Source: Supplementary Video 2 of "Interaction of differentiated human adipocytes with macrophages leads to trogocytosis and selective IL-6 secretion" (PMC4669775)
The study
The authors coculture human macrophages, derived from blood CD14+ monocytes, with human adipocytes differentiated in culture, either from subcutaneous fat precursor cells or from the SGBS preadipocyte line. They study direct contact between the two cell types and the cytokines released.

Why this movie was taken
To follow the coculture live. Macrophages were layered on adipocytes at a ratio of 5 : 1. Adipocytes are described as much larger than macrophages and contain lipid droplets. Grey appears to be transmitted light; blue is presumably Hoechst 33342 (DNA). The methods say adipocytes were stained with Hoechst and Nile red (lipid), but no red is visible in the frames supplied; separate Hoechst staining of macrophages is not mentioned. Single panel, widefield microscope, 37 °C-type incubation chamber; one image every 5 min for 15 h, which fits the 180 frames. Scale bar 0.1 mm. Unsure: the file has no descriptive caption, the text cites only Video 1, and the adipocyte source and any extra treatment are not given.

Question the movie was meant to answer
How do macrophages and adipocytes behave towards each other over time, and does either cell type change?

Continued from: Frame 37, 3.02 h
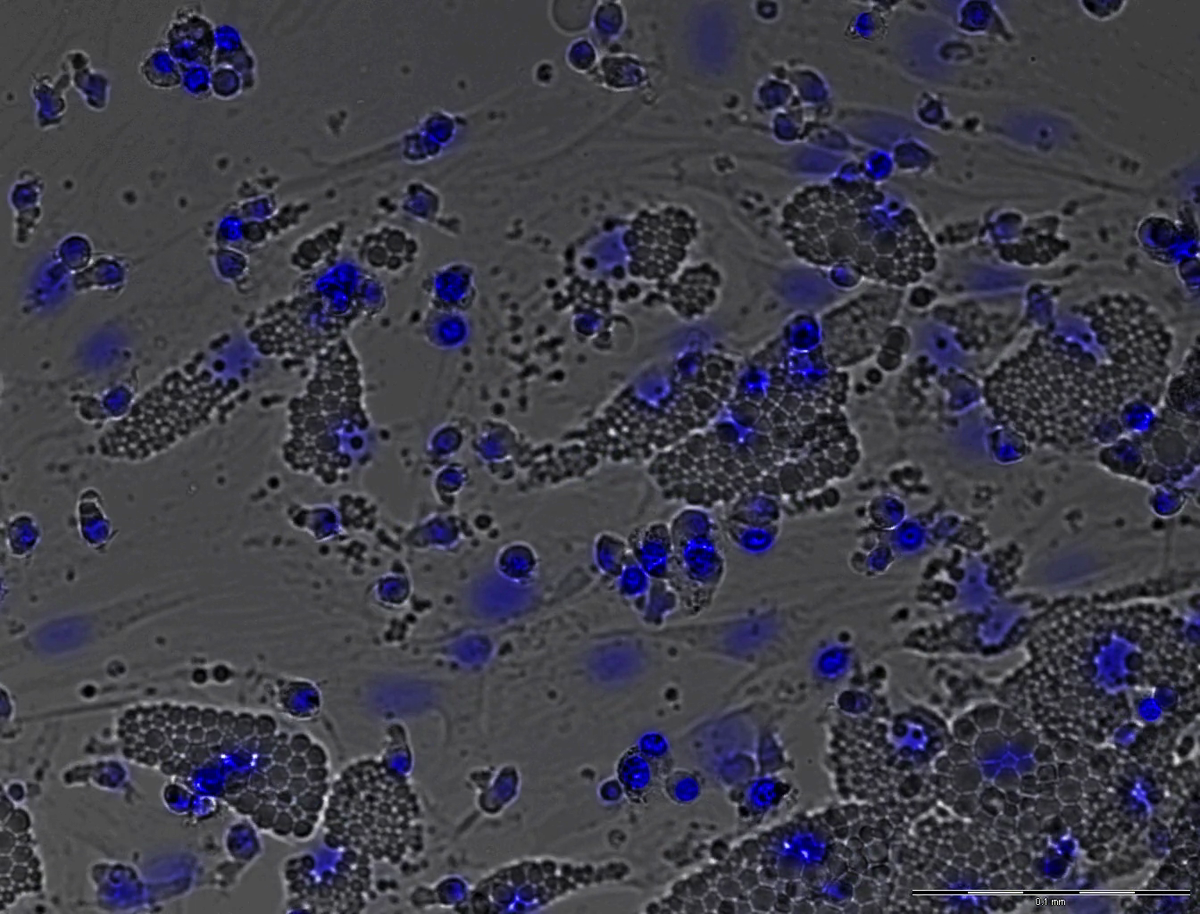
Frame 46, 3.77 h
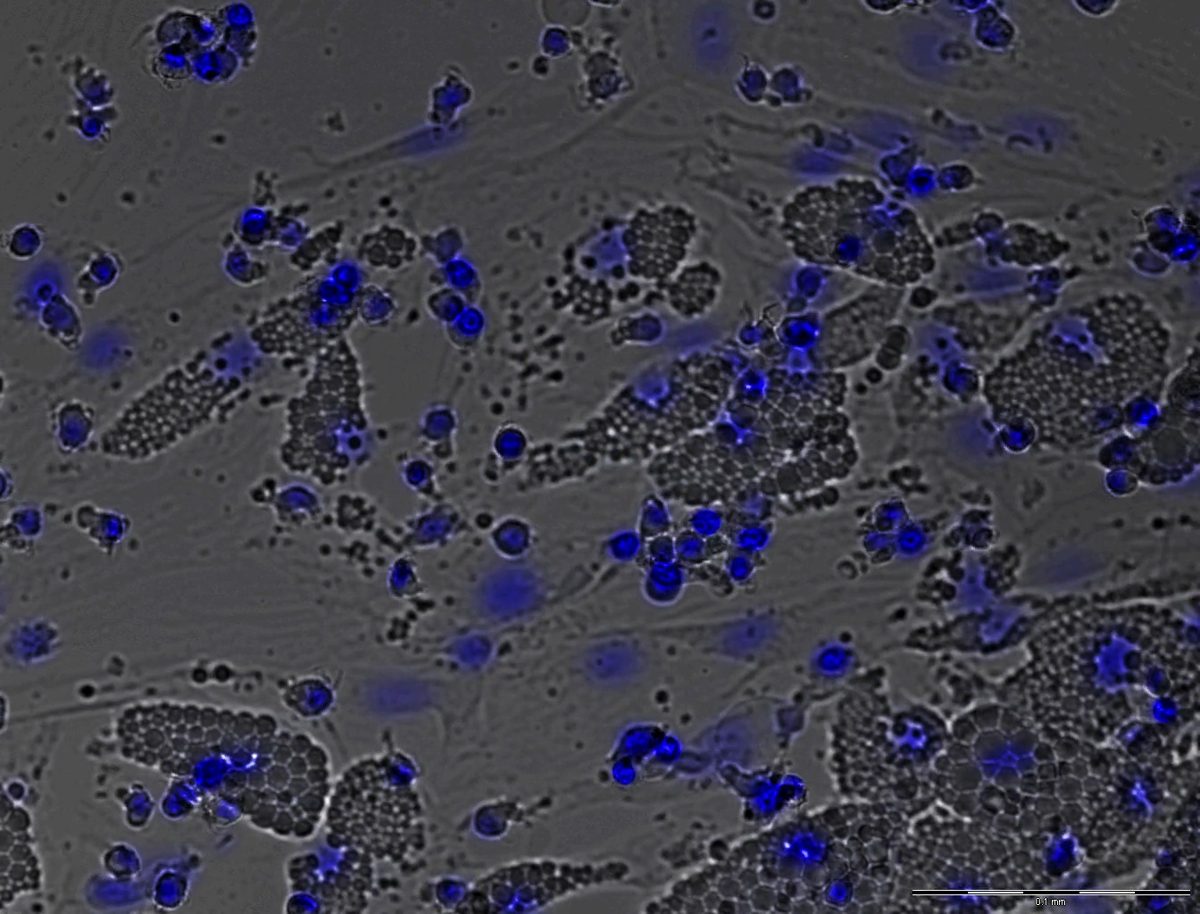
Macrophages are consolidating into groups, largely by rearranging and rounding up. Below the central adipocyte, the overlapping pile spreads into a single patch of rounded cells against the fat cell's margin, and by 3.52 h it has joined the pair beside it. In the lower open area, scattered stained cells draw together by about 3.35 h. Thinly spread macrophages then extend from the neighbouring stained group toward them, probably by lamellipodial protrusion and adhesive pulling.

The macrophage at the central adipocyte's tapered tip loses its lobes and becomes a smooth sphere with a strong Hoechst signal. It may be dying, or merely retracting and bringing its nucleus into focus, so a round, bright cell need not have started as a corpse.

Between the left and central adipocytes, the ragged pair resolves into a chain of distinct cells, which weakens my suggestion of early engulfment. Contact with fat remains optional: one macrophage leaves the left adipocyte's margin, and adipocyte droplets stay packed.

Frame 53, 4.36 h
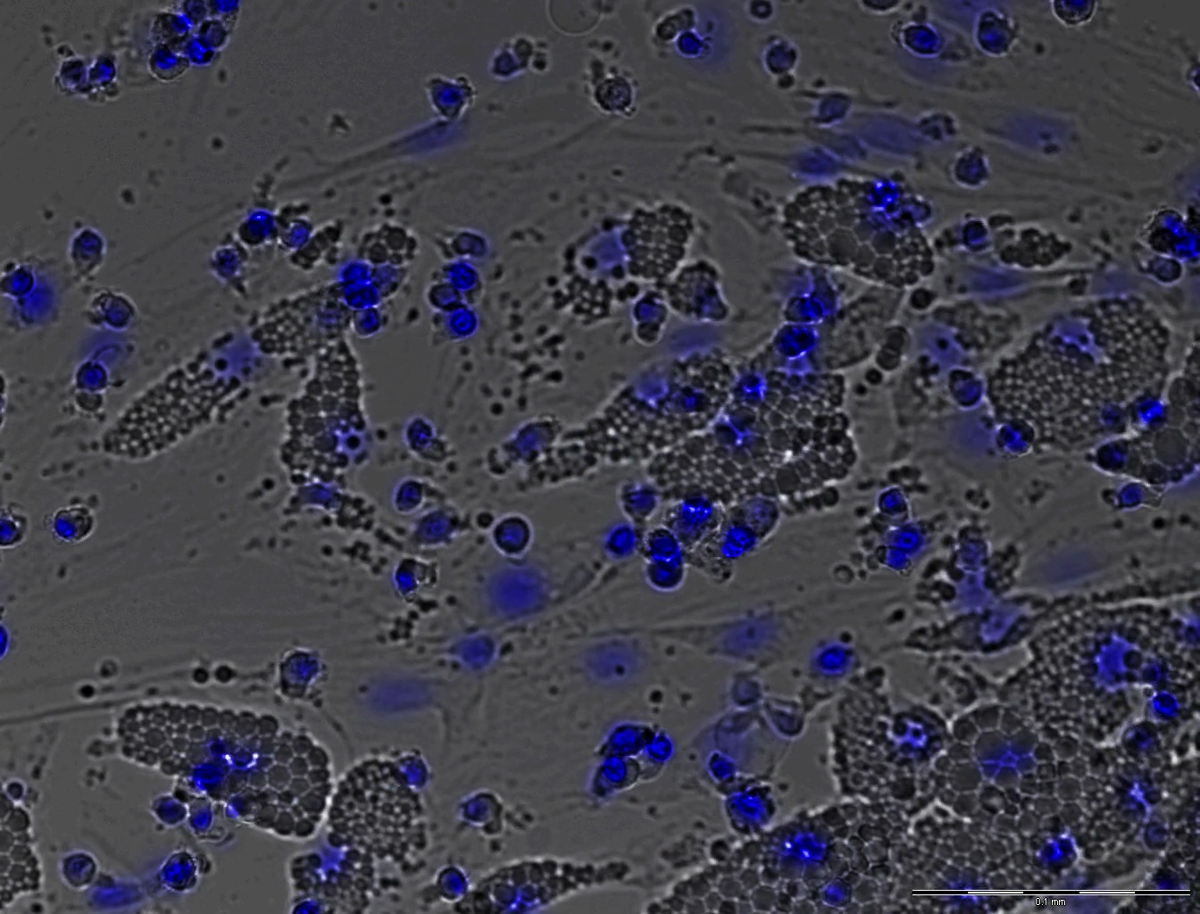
Macrophages are crawling both onto and off fat cells, so contact with an adipocyte still does not commit them to staying. At the upper adipocyte, a strongly Hoechst-stained cell moves roughly 15 µm from beside the rim to within the droplet field. Its signal then breaks into bright points, probably because overlapping droplets bend the light, although nuclear fragmentation cannot be excluded. On the opposite side, a stained cell already over the droplets moves off the lower margin while a neighbour stretches toward it, and by 4.36 h cells cluster against the stained cell below.

The smooth sphere at the central adipocyte's tapered tip appears to spread again into a ragged cell over the lipid, so my suggestion that it was dying now looks unlikely.

In the lower open area, spread macrophages creep over and around a flat, precursor-like cell. Its large, pale nucleus has been there since the start, and the thin curved edge now visible around it is probably this cell's own margin. Contact with lipid-free cells is therefore common too. The contacted adipocytes keep their droplets packed.

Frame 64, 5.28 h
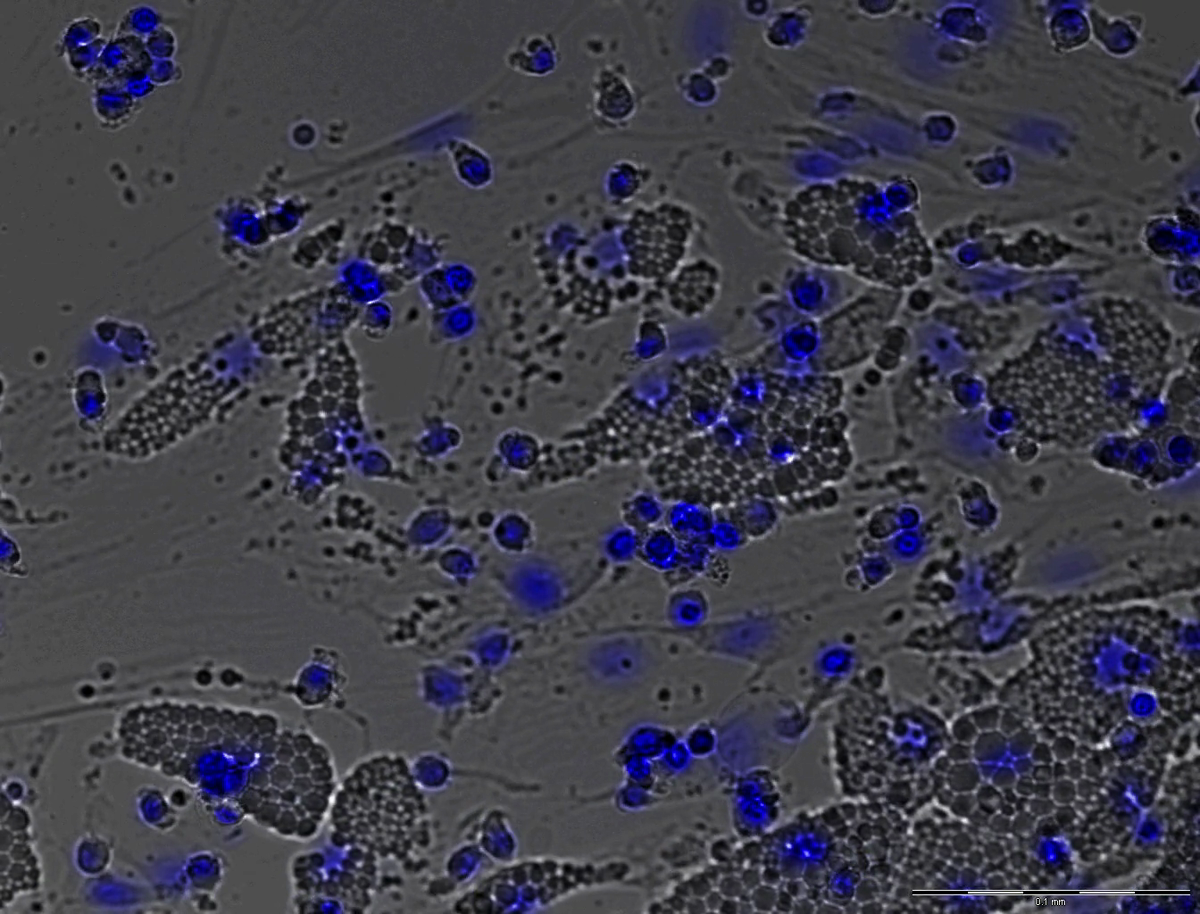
Macrophages are merging into compact aggregates while single cells still escape, so cell-to-cell adhesion seems strong but reversible. In the upper-left group, a nearby pair joins the larger cluster by about 4.5 h, and the mass then contracts and shifts as one, probably through shared actomyosin tension. Below the central adipocyte, the pile also tightens, but a strongly Hoechst-stained cell at its lower edge separates after 4.94 h and moves roughly 15 µm clear.

At the upper adipocyte, a companion macrophage slides along the rim and sits as a round cell beside the fragmented signal at 5.28 h. The signal itself stays broken over the droplets, so distortion and nuclear fragmentation remain unresolved.

The precursor-like cells are themselves moving and drawing in. One large, pale nucleus near the lower-left adipocytes moves about 15 µm. Another, below the central adipocyte's tip, shrinks from about 230 to 170 µm² and brightens, as expected if a flat cell contracts and thickens, although focus could contribute. In the lower open area, a third keeps its pale nucleus and a thin, rounded margin about 30 µm wide while macrophages climb over it. The larger adipocytes keep their droplets packed.

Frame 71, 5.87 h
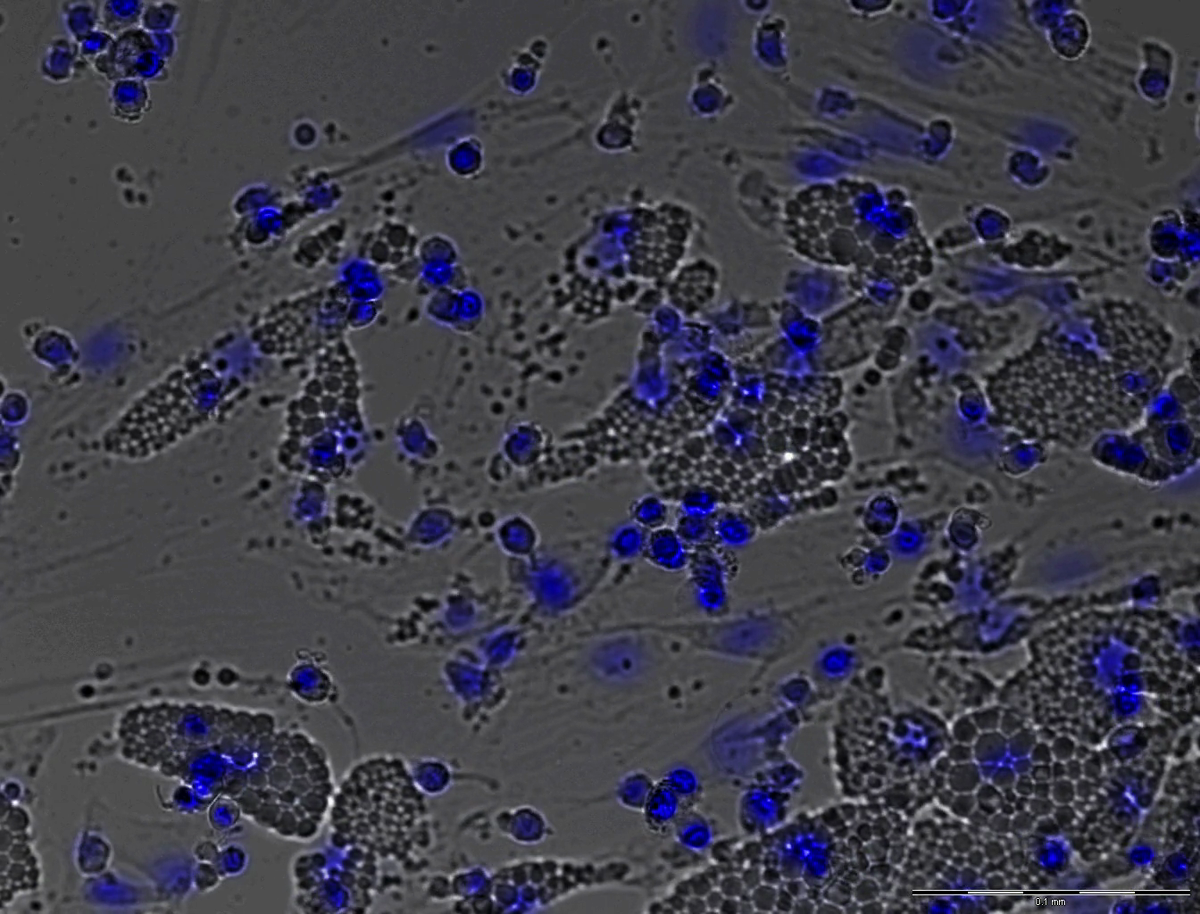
Macrophages are moving onto the adipocytes in greater numbers while their own clusters loosen. Most arrive late, after about 5.7 h, along the central adipocyte's upper margin, where several now overlap its droplets; others lie over the left adipocytes. Local crawling and adhesion probably suffice, since chemoattraction remains untested. The upper-left aggregate opens into a ring around one granular macrophage, and the stained group in the lower open area shifts and separates, so my compacting trend was temporary.

Below the central adipocyte, the stained cell that had broken away stays apart until 5.78 h. A granular macrophage extends from the pile and touches it by 5.87 h, probably through actin-driven protrusion, without visible engulfment.

At the upper adipocyte, the broken Hoechst signal gathers by about 5.7 h into a compact nucleus beside its companion's. This favours droplet distortion over nuclear fragmentation.

In the lower open area, macrophages spread across the precursor-like cell, and its thin margin apparently draws in near 5.5 h before spreading again. The nucleus below the central adipocyte's tip keeps shrinking and brightening, so some lipid-free cells contract while the adipocytes' droplets stay packed. Lipid uptake is not shown.

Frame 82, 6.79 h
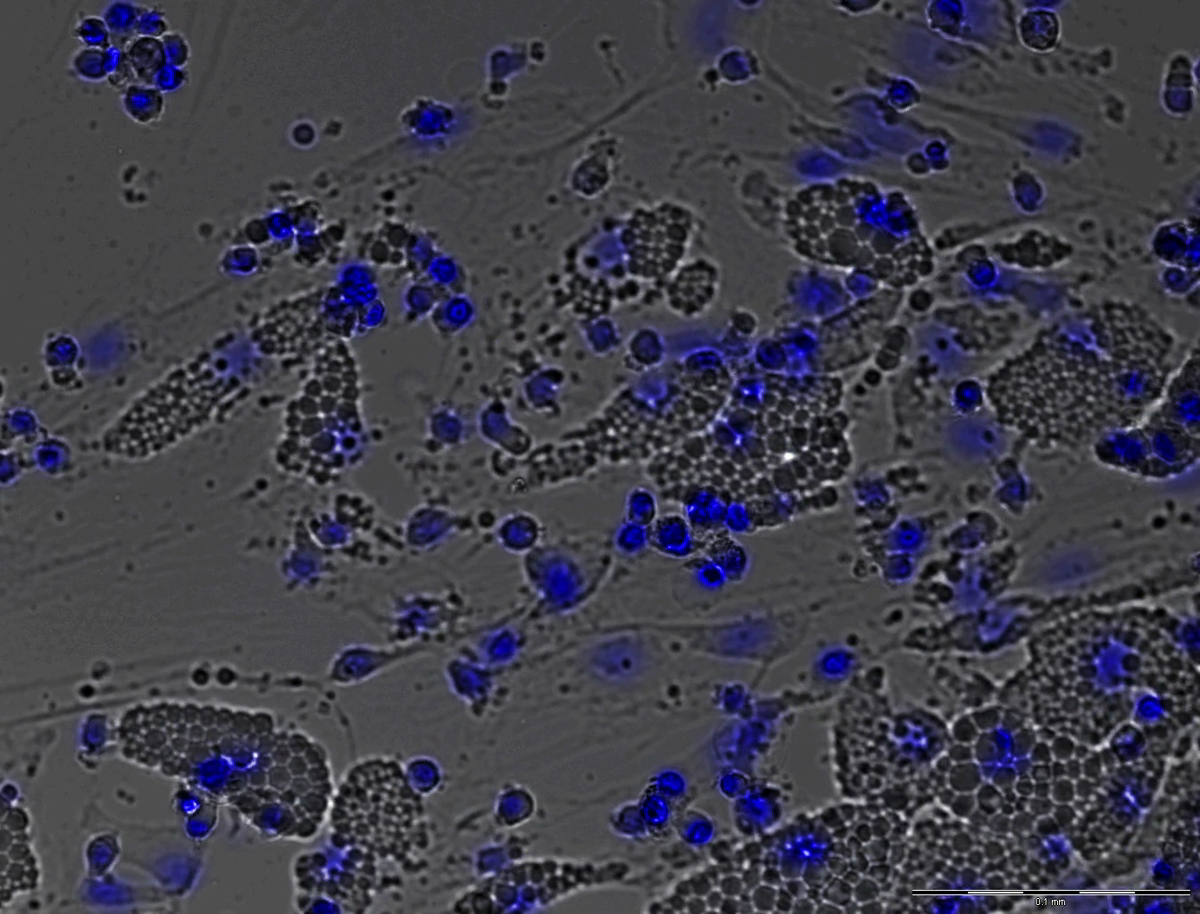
Macrophages are leaving fat cells about as readily as they boarded them, so the late arrival on the central adipocyte did not become stable occupation. Several slide from its droplets to the upper rim, exposing a droplet field that is still packed. A stained cell also crosses the lower-left adipocyte and, mainly after 6.45 h, leaves by its left tip, about 35 µm from its start. Local crawling with reversible adhesion explains both.

Below the central adipocyte, the granular macrophage that had reached out to the stained cell shortens into a rounded form by 6.20 h and brings it closer to the pile. Actomyosin contraction probably pulls the tethered cell in; it stays distinct, so this is capture without visible engulfment.

In the lower open area, macrophages pile onto the precursor-like cell, and by 6.62 h their nuclei overlap its pale nucleus in a dense, mottled column. The thin margin is still visible beside the column, so the cell beneath is covered rather than collapsing. The upper-left ring persists, so some macrophage contacts last longer.

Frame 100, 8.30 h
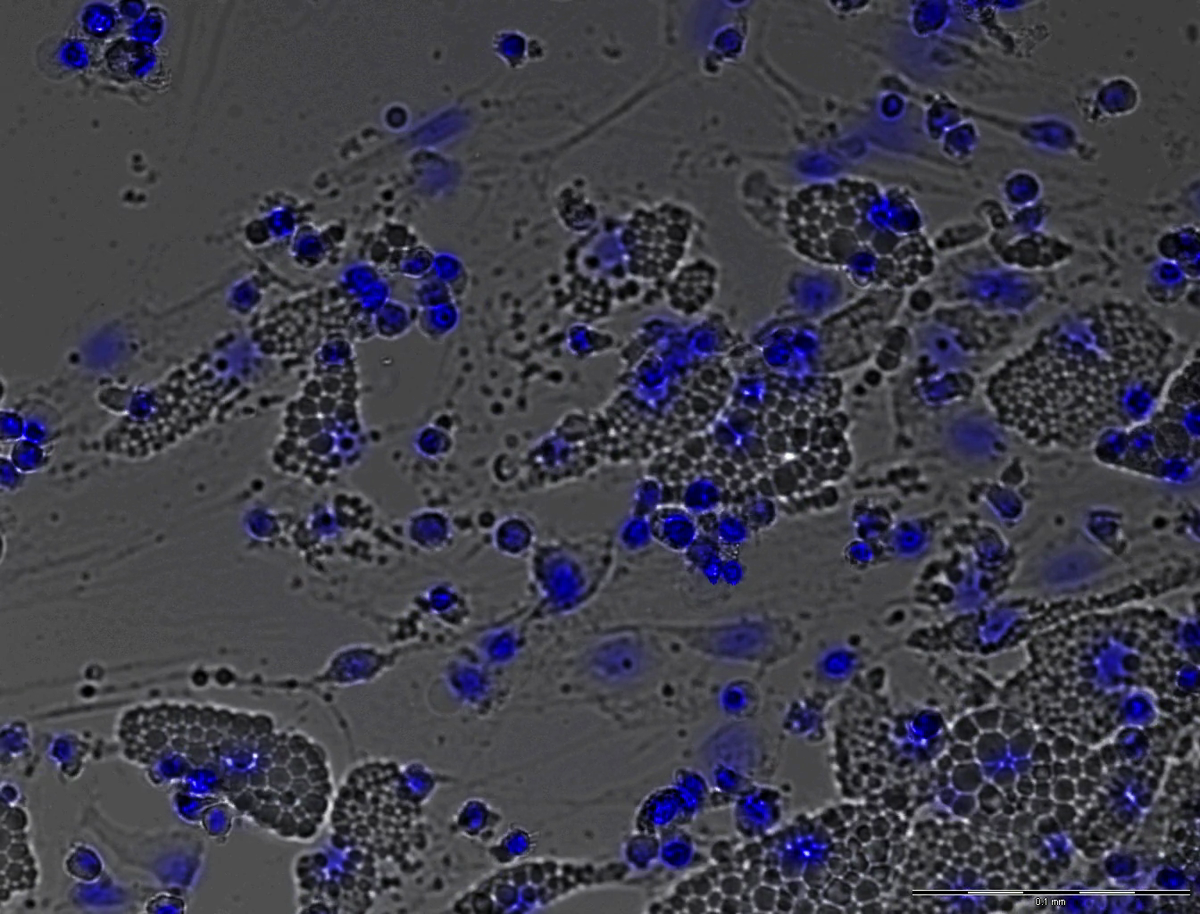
Macrophages board the fat cells again, so the earlier departures were turnover rather than abandonment. The elongated macrophage near the central adipocyte's tapered tip crawls onto the lipid by 7.29 h and remains on that arm through 8.30 h. Others assemble along the upper-left margin; two still rounded at 8.04 h apparently merge into a ragged group over the droplets by 8.30 h, probably by spreading and gaining adhesion. The adipocyte's droplets stay packed beneath them, without visible uptake.

Below it, the captured stained cell meets the granular macrophage, and by 7.54 h two small, intensely stained bodies lie at the pile's lower edge. A thin-edged bubble nearby makes apoptotic nuclear fragmentation plausible, but two adjoining cells could look the same, and engulfment is not shown.

In the lower open area, macrophages move off the precursor-like cell and its pale nucleus reappears. A rounded macrophage beside it changes abruptly: between 7.96 and 8.04 h its cytoplasm turns pale and thin-edged, and its nucleus moves off centre and brightens. This suggests death with swelling; in mouse macrophages undergoing pyroptosis, swelling precedes rupture and nuclear condensation accompanies it (PMC6294780). No membrane-integrity marker tests that here. The upper-left ring shifts and opens as its granular macrophage ruffles at the edge.

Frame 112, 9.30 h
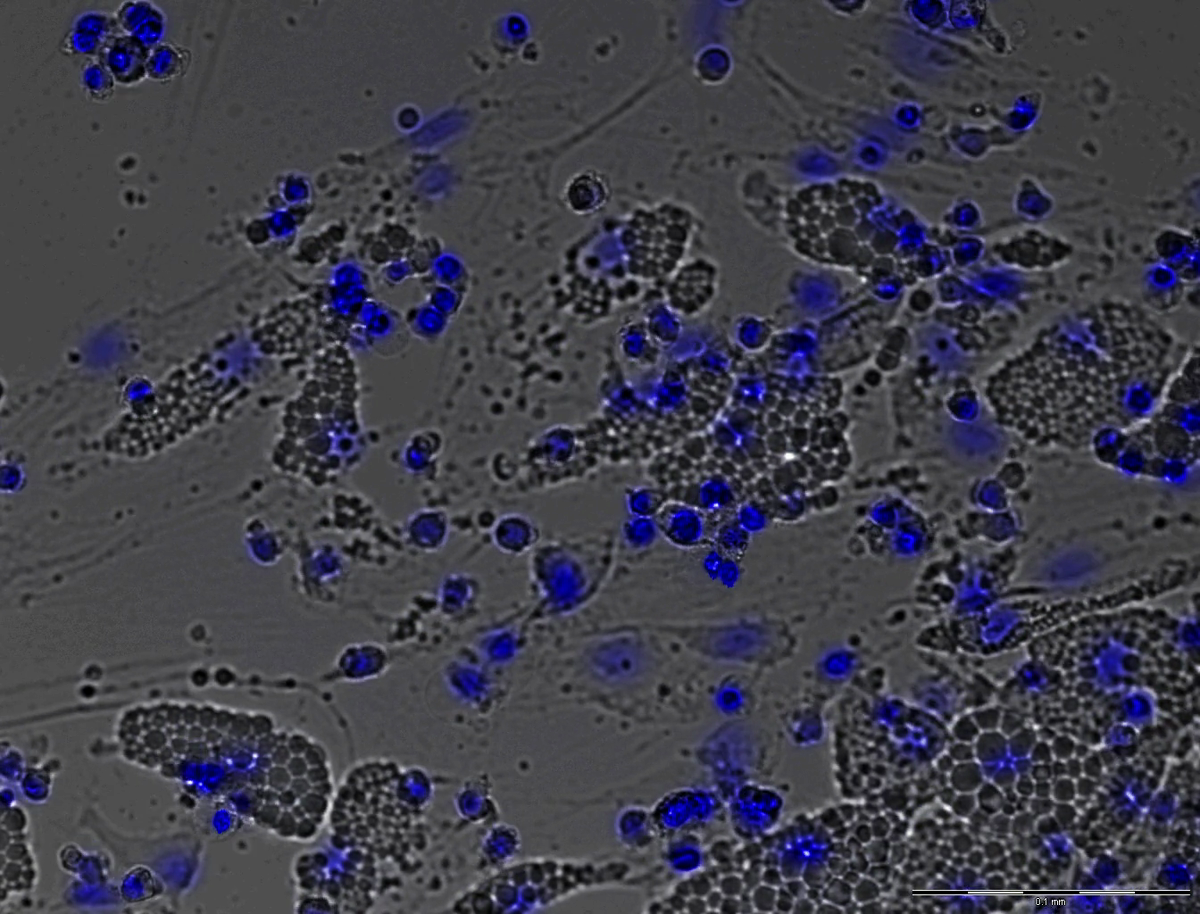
Macrophages are shifting back toward rounded, separate cells on the central adipocyte while more gather at the upper one. The ragged group on the central adipocyte's upper-left margin resolves into distinct round cells from about 8.46 h, and some end just outside the rim. The apparent merging was therefore overlap, not fusion, and probably ended as protrusions retracted and adhesions weakened. By contrast, the macrophage on the tapered arm stays.

At the upper adipocyte, cells accumulate on the lower-right side mainly after 8.97 h. A small chain of droplets there is no longer recognisable once a granular macrophage occupies its place; the cell may have displaced, covered or taken up that lipid. Larger adipocytes keep their droplets packed.

Below the central adipocyte, the two intensely stained bodies remain together beside the granular macrophage, so neither clearance nor further fragmentation is evident. The upper-left ring closes again around its granular cell, so its opening was reversible.

